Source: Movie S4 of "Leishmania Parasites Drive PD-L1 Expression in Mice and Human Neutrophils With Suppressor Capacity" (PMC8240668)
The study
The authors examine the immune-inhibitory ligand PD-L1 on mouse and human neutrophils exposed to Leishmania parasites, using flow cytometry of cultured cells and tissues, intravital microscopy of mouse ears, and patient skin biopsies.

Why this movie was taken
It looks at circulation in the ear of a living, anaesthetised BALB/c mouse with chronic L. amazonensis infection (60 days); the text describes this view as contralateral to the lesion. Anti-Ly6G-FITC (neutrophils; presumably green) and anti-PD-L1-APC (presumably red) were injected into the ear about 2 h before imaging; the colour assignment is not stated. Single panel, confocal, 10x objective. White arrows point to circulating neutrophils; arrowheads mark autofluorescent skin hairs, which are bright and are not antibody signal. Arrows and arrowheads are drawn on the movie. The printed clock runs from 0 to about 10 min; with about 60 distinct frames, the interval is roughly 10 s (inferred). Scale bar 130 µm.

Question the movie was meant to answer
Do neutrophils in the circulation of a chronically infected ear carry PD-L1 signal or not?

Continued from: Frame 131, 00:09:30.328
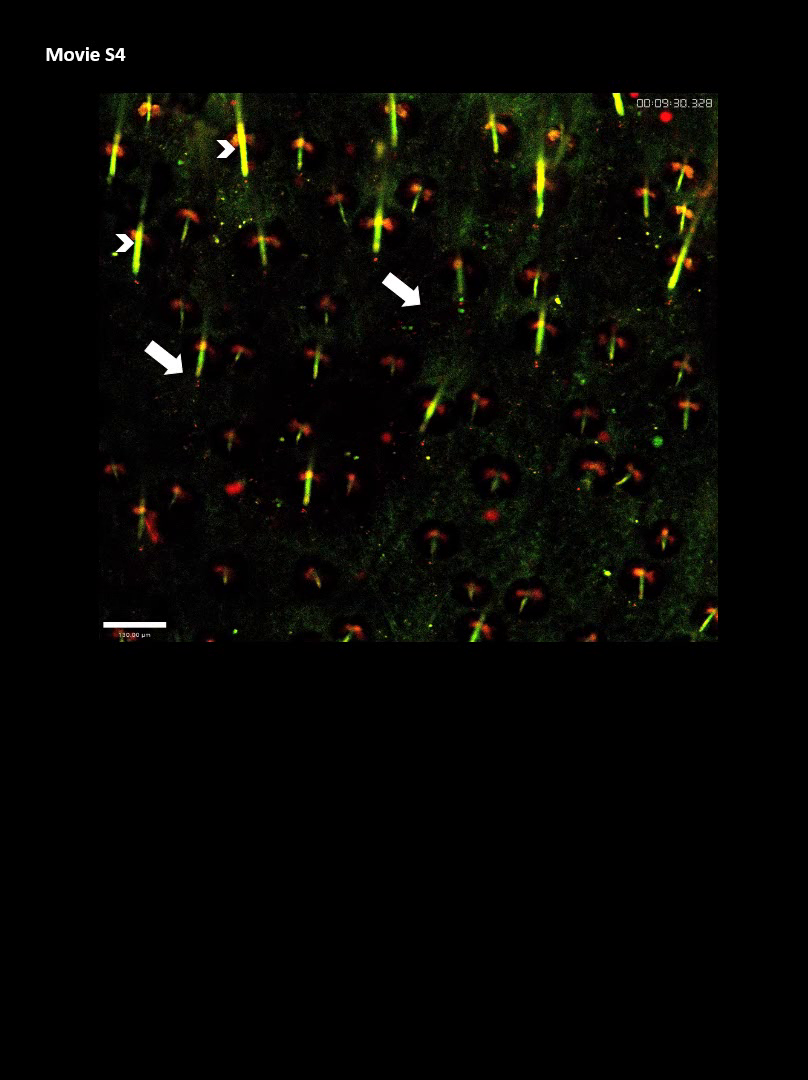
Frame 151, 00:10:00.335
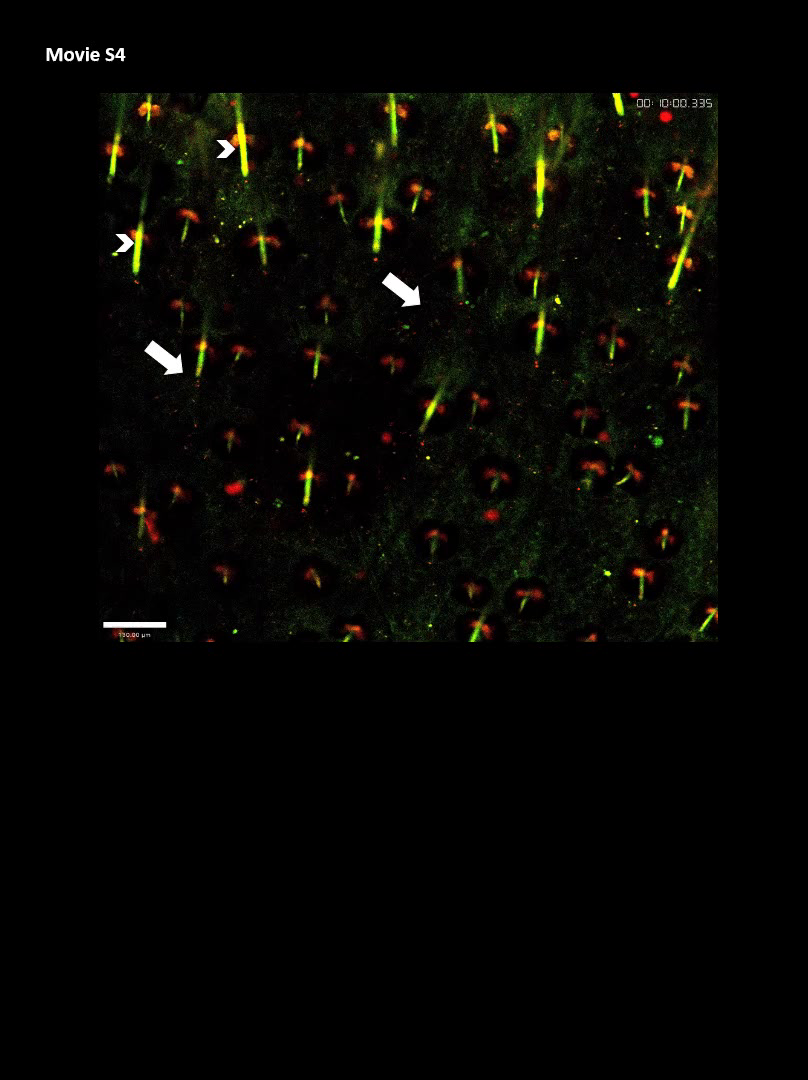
Ly6G-positive cells are still clearing and being replaced at the end of the recording, which favours passage over lasting arrest. The pair at the follicle base by the central arrow has left by 9:45, and by 10:00 a different spot, perhaps two close together, sits just beside it. Above this follicle, paired spots shift at 9:45 and give way to one elongated spot at 10:00. Below the two closely set follicles the second long-held cell has also left by 10:00, while other Ly6G spots lie to one side of it, so even the longest stays here ended in release.

The presumed PD-L1 speck at the follicle base stays when the Ly6G pair leaves, which supports its belonging to the follicle. No passing neutrophil shows sustained overlap, and the cell that had held still until this interval showed none either, so scan timing is an unlikely reason. Any PD-L1 on these cells is below what this view detects. That could mean PD-L1 is low or absent, but weak signal, dimming or poor antibody access to blood could also hide it. Comparison with neutrophils in the lesion under the same settings would help separate these.

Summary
In this chronically infected ear, neutrophils carried by blood thread through small vessels between hair follicles, and few are in view at once. Ly6G-positive specks lined the stretch beside the central arrow at 0:00, had largely gone by 45 s, and were replaced in irregular waves, sparse at 2:30 and 7:45–8:15 and still turning over at 10:00. Cells also passed just above the adjacent follicle from the first minute, and near more distant follicles at 1:00–1:15 and from 4:00. Follicles and large rounded bodies stayed put, so turnover reflects passing cells, not tissue movement. Most cells moved on between scans about 15 s apart, but some did not: one at the follicle base held from 0:00 to 0:45, a few slowed along the stretch, an elongated one sat at another follicle's rim from 5:45 to 7:00, and two below a pair of follicles held from the start until 9:15 and 9:45, then left. The clearest presumed PD-L1 specks in the central stretch stayed in place throughout. No clear neutrophil extravasation was seen.

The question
The movie answers this with fair confidence for the labelled cells: the passing Ly6G-positive neutrophils show no convincing PD-L1 signal. Where Ly6G and presumed PD-L1 specks touch, at 5:00 and 9:30 at the follicle base, the PD-L1-channel speck is fixed and outlasts the cells. Scan timing is an unlikely explanation, because neutrophils that held still for 45 s to more than 9 min lack clear overlap too, and no separate PD-L1 specks come and go as a displaced signal would. Relative to their Ly6G signal, the passing cells have no more PD-L1-channel signal than those in the same study's 1 h movie, which its authors describe as lacking PD-L1. This favours low or absent PD-L1 on circulating neutrophils. It does not prove absence, because the channel assignment is presumed, weak signal could be lost as the tissue dims, and PD-L1 staining of blood cells was not verified.

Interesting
Neutrophil supply is intermittent, and waves above the central follicle tend to precede waves in the arrowed stretch by about 30–45 s. One vessel passing beneath the follicle, with cells travelling at roughly 6–8 µm/s, would explain this; so would connected vessels, or chance among few cells. It would be slow beside the 57 µm/s rolling reported in normal mouse ear venules (PMC7700516). Fast imaging with a plasma dye would test it.

Two Ly6G-positive cells stayed for over 9 min and then left without fading first. Adhesion to endothelium or plugging of a capillary are both possible; their long hold and disappearance are well supported, the cause is not. Imaging with an endothelial label, with and without integrin blockade, would separate these.

Small fixed specks in the presumed PD-L1 channel sit below many hair shafts. They could be PD-L1-bearing follicle or resident immune cells, or autofluorescence and trapped antibody. Isotype-control and unstained ears, then PD-L1-deficient mice, would separate these.

Rounded bodies of about 20–40 µm, mostly in the presumed PD-L1 channel, persist throughout, and one lies in the presumed Ly6G channel. Similar stationary bodies in the PD-L1 channel are plentiful in the study's 1 h movies, so they are probably not a product of chronic infection. They might be resident cells, autofluorescent skin structures or antibody aggregates. Higher-magnification z-stacks with nuclear and macrophage labels, and unstained ears, would test this.

